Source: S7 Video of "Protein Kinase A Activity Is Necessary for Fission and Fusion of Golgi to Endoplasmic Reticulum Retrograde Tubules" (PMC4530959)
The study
The authors treat cultured mammalian cells with brefeldin A (BFA), a fungal metabolite already known to send Golgi proteins back towards the endoplasmic reticulum (ER) via membrane tubules, and test whether inhibiting protein kinase A (PKA) affects this Golgi-to-ER transport, in fixed and in live cells.

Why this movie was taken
It is part of the live imaging of Golgi proteins during combined treatment. An NRK (rat kidney fibroblast) cell transiently expresses GalT-YFP, the transmembrane domain of the Golgi enzyme β-1,4-galactosyltransferase fused to YFP, which marks Golgi membrane (white on black). The cell is kept at 37°C in 5 μg/ml BFA plus 100 μM myr-PKI-A, a myristoylated peptide inhibitor of PKA. Single panel, fluorescence microscopy with a 60x objective. The printed clock gives minutes:seconds after the start of treatment, from 12:06 to 15:01; 26 frames, which works out at about 7 s apart if evenly spaced. Scale bar 5 µm.

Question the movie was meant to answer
How do GalT-YFP-labelled Golgi membranes, including any tubules, behave over time when BFA is given together with a PKA inhibitor?

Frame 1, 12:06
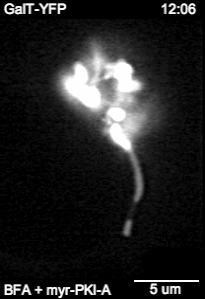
The Golgi in this NRK cell still holds most of its visible GalT-YFP after 12 minutes in BFA plus PKA inhibitor, but it has sent out a long membrane tubule. Normally, Golgi enzymes such as GalT are held in stacked cisternae beside the nucleus, while Arf1-GTP recruits COPI coats that help sort and recycle membrane. BFA blocks exchange factors, mainly GBF1, that load Arf1 with GTP, so COPI falls off and the Golgi tubulates and fuses with the ER [PMC4213061]. In other work the tubules grow along microtubules, with kinesin implicated in the pulling. Myr-PKI-A tests whether PKA activity supports that route.

Here GalT-YFP fills several compact bodies, probably remaining cisternal clusters, arranged around a darker centre, with no clear ER network or nuclear envelope labelling around them. One body tapers into a tubule about 7 µm long, dim because a narrow tube carries little membrane. Near its far end the signal thins, then brightens at the tip, which could be a constriction, a detaching fragment or a dip out of focus. A second, blurrier process about 3 µm long leaves the cluster on its far side. Tubule formation is therefore not abolished. In the study's BFA-only cell (S6 video) GalT-YFP was already spilling into a diffuse surrounding pool by about 12:04, so the retention here fits delayed delivery, but that is one cell against one.

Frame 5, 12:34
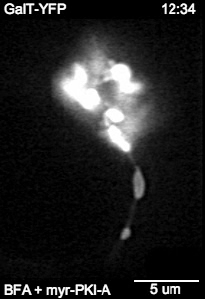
The tubule stays attached to the Golgi, but its membrane is redistributing from a fairly even tube into swellings joined by narrow threads. The stretch beyond the first thick segment was already thin. By 12:20 the base next to the Golgi body has narrowed too, and the membrane between gathers into a spindle about 2.5 µm long and nearly 1 µm wide. A faint thread still runs to the small distal bead, which favours a constriction over the detached fragment I considered earlier.

This resembles pearling, in which membrane tension or a change in curvature makes a tube unstable; pulling by motors could supply the tension. It could precede fission, but no break is clear. A faint process also reaches past the bead from 12:13, longest around 12:20, then fades: brief extension and retraction, or drift through focus.

The process on the far side of the cluster sharpens at 12:13-12:20, then dissolves into haze by 12:34. It may have retracted or left the focal plane, which shifts briefly at 12:20. The Golgi bodies remain bright, with no ER pattern, so bulk emptying has not begun, although their saturated signal could hide modest loss.

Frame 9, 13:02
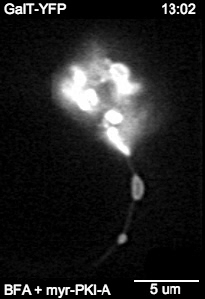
The tubule is still being drawn outward, while its large swelling rounds up into a membrane sac. The swelling shortens from about 2.5 to 2 µm without narrowing, and from 12:41 it shows a rim of GalT-YFP around a dimmer core. That is expected of a membrane-anchored protein surrounding a fluid-filled lumen, so the "spindle" is better read as a dilated compartment than as densely gathered membrane.

The small bead moves about half a micron farther from the Golgi. Beyond it the faint process sharpens and reaches roughly 3 µm from 12:55, making the whole structure about 10 µm long. Microtubule motors probably pull it, though refocusing may account for some of the gain. The thin neck at the Golgi persists, with no clear fission.

One rounded Golgi body on the far side of the cluster also develops a dimmer centre, suggesting a swollen cisterna. A body on the opposite flank instead shows a narrow dark cleft, more like the boundary between two abutting compartments. Both were masked by saturation, whose area falls by about a fifth since 12:34; bleaching or slight GalT loss may have unmasked them. The surroundings do not brighten, so bulk delivery still appears not to have begun.

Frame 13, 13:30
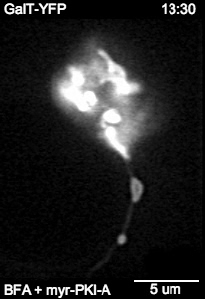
Another Golgi body is now being drawn into a tubule, so the drug pair has not stopped tubules from starting at this late time. The swollen body on the far side of the cluster from the first tubule keeps its round rim until about 13:16. By 13:23 its outline is pulled to a corner, and by 13:30 a process about 1.5-2 µm long leaves it, the tip having advanced about 0.8 µm in the last 7 s. The round compartment becomes angular as this happens, as expected if a point force, probably from a microtubule motor, pulls membrane from its rim.

The first tubule stays attached at its thin neck, with its bead nearly still. Its distal process is slightly longer, at about 3.3 µm, and carries more GalT-YFP than at 13:02, so membrane is probably still being fed into it. The sac remains about 2 µm long but flattens on one side into a half-moon. Pearling should make symmetrical swellings, so an uneven pull on the sac, or its lying against another structure, may also shape it.

Neither tubule visibly drains into the ER.

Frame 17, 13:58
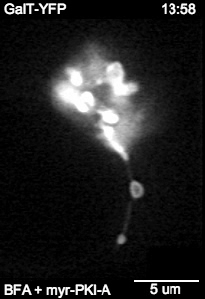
Both Golgi outgrowths are now losing their extensions, although the first one stays tied to the Golgi through its sac and bead. The newer tubule shrinks to a stub within about 7 s and is gone by 13:51, and its parent compartment springs from angular back to a smooth ring. That recoil suggests the pulling force was released, probably by motors detaching, so that membrane tension drew the tube home.

The first tubule's process beyond the bead, about 3 µm long, forks at 13:37 about a micron past the bead, then at 13:44 carries a bright, sideways kink joined to the bead only by a very faint link. Its GalT-YFP peaks here at about half the bead's signal. By 13:51 it is under 2 µm and by 13:58 almost gone. It shortens toward the bead, which suggests buckling and retraction, yet only about a tenth of its signal reappears in the bead. The rest may have flowed on toward the Golgi, been cut loose, merged with the ER or tilted out of focus; the movie cannot say.

The sac shortens from about 2 to 1.5 µm into a rounded ring and loses roughly a fifth of its signal since 13:02, more than the bead does, so some membrane probably left it. The oval Golgi body next to the tapered one puts out a short point toward its neighbour from 13:51. The Golgi bodies stay bright, with no drainage into the ER evident.

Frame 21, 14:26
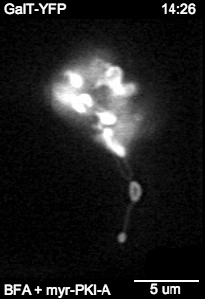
The first outgrowth is now tied to its Golgi body by what look like two thin tubules, so its connection is being remodelled rather than cut. From 14:12 a second faint thread runs beside the original neck, and by 14:26 the two leave the Golgi body about half a micron apart and converge near the sac. They could be the edges of one widened neck, but such edges should be about as bright as the sac's rim, and both are much dimmer. Probably a new tubule grew along the same microtubule path, or two that lay side by side have separated; I cannot tell whether the second has fused with the sac.

The Golgi body's tapered tip becomes blunter, consistent with some membrane recoiling. The sac returns to a half-moon at 14:05-14:12, then becomes a narrower oval about 1.6 µm long, so its shape fluctuates.

The bead barely moves, no process regrows beyond it, and no drainage into the ER is evident.

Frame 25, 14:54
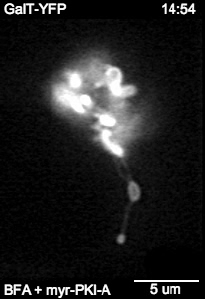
The Golgi and its outgrowth have settled into a near standstill: membrane is neither pulled farther out nor visibly absorbed by the ER. The two faint threads between the Golgi body and the sac persist and still converge near the sac. Their survival for about 40 s since 14:12 argues against a passing flicker, but does not show whether both have fused with it. The sac holds at about 1.6 µm, tilting back toward a half-moon, and the bead stays within about 0.2 µm of its place with no new process beyond it. Continued attachment without growth suggests that pulling force and membrane tension are roughly balanced, or that the bead is anchored, perhaps to a microtubule or the ER.

The short lobe beside the ring-shaped Golgi body now shows a rim around a dimmer core, probably another swollen cisterna, although focus could contribute. Nearly 15 minutes into treatment, GalT-YFP remains concentrated in Golgi bodies with no ER pattern, though they have dimmed gradually, mostly in a way bleaching could explain because the surroundings have not brightened. In the study's BFA-only cell (S6 video) only a small remnant was left in a diffuse glow at this time. The contrast fits slower transfer under PKA inhibition, with one cell in each condition.

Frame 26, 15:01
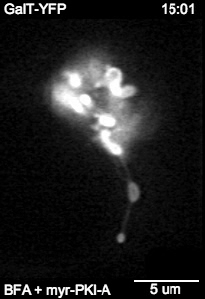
The Golgi stays in its stalled state to the end of the movie: GalT-YFP is still concentrated in the Golgi bodies at 15:01, with no ER network or nuclear envelope labelled. The first outgrowth remains connected, its sac still about 1.6 µm long and its bead within about 0.1 µm of its last position. The sac is again a flat-sided half-moon and its dim core is less distinct, probably through tilting or a small focus change, since filling of the lumen by a membrane-anchored protein is not expected. Both threads to the Golgi body can still be traced, one slightly fainter than before, so the double connection has lasted about 50 s, although whether both open into the sac remains unsettled.

Over these three minutes, short tubules formed and were lost while the main outgrowth changed shape but stayed attached, without visible emptying of the Golgi. BFA can therefore still deform Golgi membrane here. Because one outgrowth persists throughout, and a tubule marked by another Golgi protein lasts for nearly half an hour under the same drugs (S2 video), the delay probably lies after tubules form, in merging with the ER or being severed, rather than in starting or sustaining them. The slow dimming of the Golgi bodies may be bleaching. One cell cannot show which step, if any, needs PKA.

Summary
Golgi enzymes such as GalT stay in the Golgi because Arf1 and COPI coats organise its membrane traffic. BFA stops Arf1 loading; the uncoated Golgi then tubulates and fuses with the ER [PMC4213061]. In this NRK cell, GalT-YFP is still in compact Golgi bodies at 12:06, one of which has extended a tubule about 7 µm long; a shorter process on the far side of the cluster fades by 12:34. By 12:34 the tubule has gathered into swellings joined by thin threads, and from 12:41 the largest is a sac with a labelled rim. A process beyond the distal bead reaches about 3 µm from 12:55, forks and kinks at 13:37-13:44, and is nearly gone by 13:58, with little of its signal regained by the bead. Another Golgi body sends out a short tubule by 13:30, lost by 13:51 as its parent becomes round again. From 14:12 a second faint thread runs beside the first neck and can still be traced at 15:01. The bead and sac stay connected, and no ER pattern appears. Pulling by motors against membrane tension probably explains many of these changes.

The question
The movie answers this partly. With BFA plus PKA inhibitor, this cell's Golgi membrane still forms tubules (12:06, 13:30). They constrict, swell or partly disappear (12:34, 13:02, 13:58), but one outgrowth stays attached throughout while most visible GalT-YFP remains in the Golgi bodies to 15:01. In the study's BFA-only cell (S6 video) a tubule also lasted for minutes, but from about 11:20 the Golgi emptied into a brightening surround and little was left by 15:00; here the surround does not brighten. That fits delayed Golgi-to-ER transfer after tubules have formed. The Golgi bodies do dim steadily, probably largely by bleaching, since the isolated bead also dims by about a fifth after 13:02. Saturation hides the true loss, and dilute GalT in the ER could be too dim to detect. With one cell in each condition and recording only from 12:06, the comparison supports a delay but does not prove PKA caused it, or whether the step affected is fusion, severing or something else.

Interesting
1. One Golgi body, later its neighbouring lobe, and the tubule's sac show GalT-YFP rims around dimmer cores (13:02, 13:58, 14:54). Their lumens may be swollen, by ion or pH imbalance or by the drugs. I am fairly confident of the rims, less of the cause. Electron microscopy, a lumenal marker and single-drug controls would test this.

2. The process beyond the bead doubles in signal before 13:44, then vanishes within about 14 s, while the bead stays nearly still and gains only about a tenth of that signal. The membrane may have slid back toward the Golgi, been cut off, merged with the ER or left focus. The bead may be anchored to a microtubule or to an ER contact that has not fused. Confidence is low. Imaging in three dimensions with ER and microtubule markers, plus nocodazole, could separate these.

3. Two faint threads link the Golgi body and sac from 14:12 to 15:01. They could be parallel tubules on a shared track or the edges of one flattened neck. Confidence is moderate that there are two lines, low on what they are. Super-resolution imaging or correlative electron microscopy would decide.

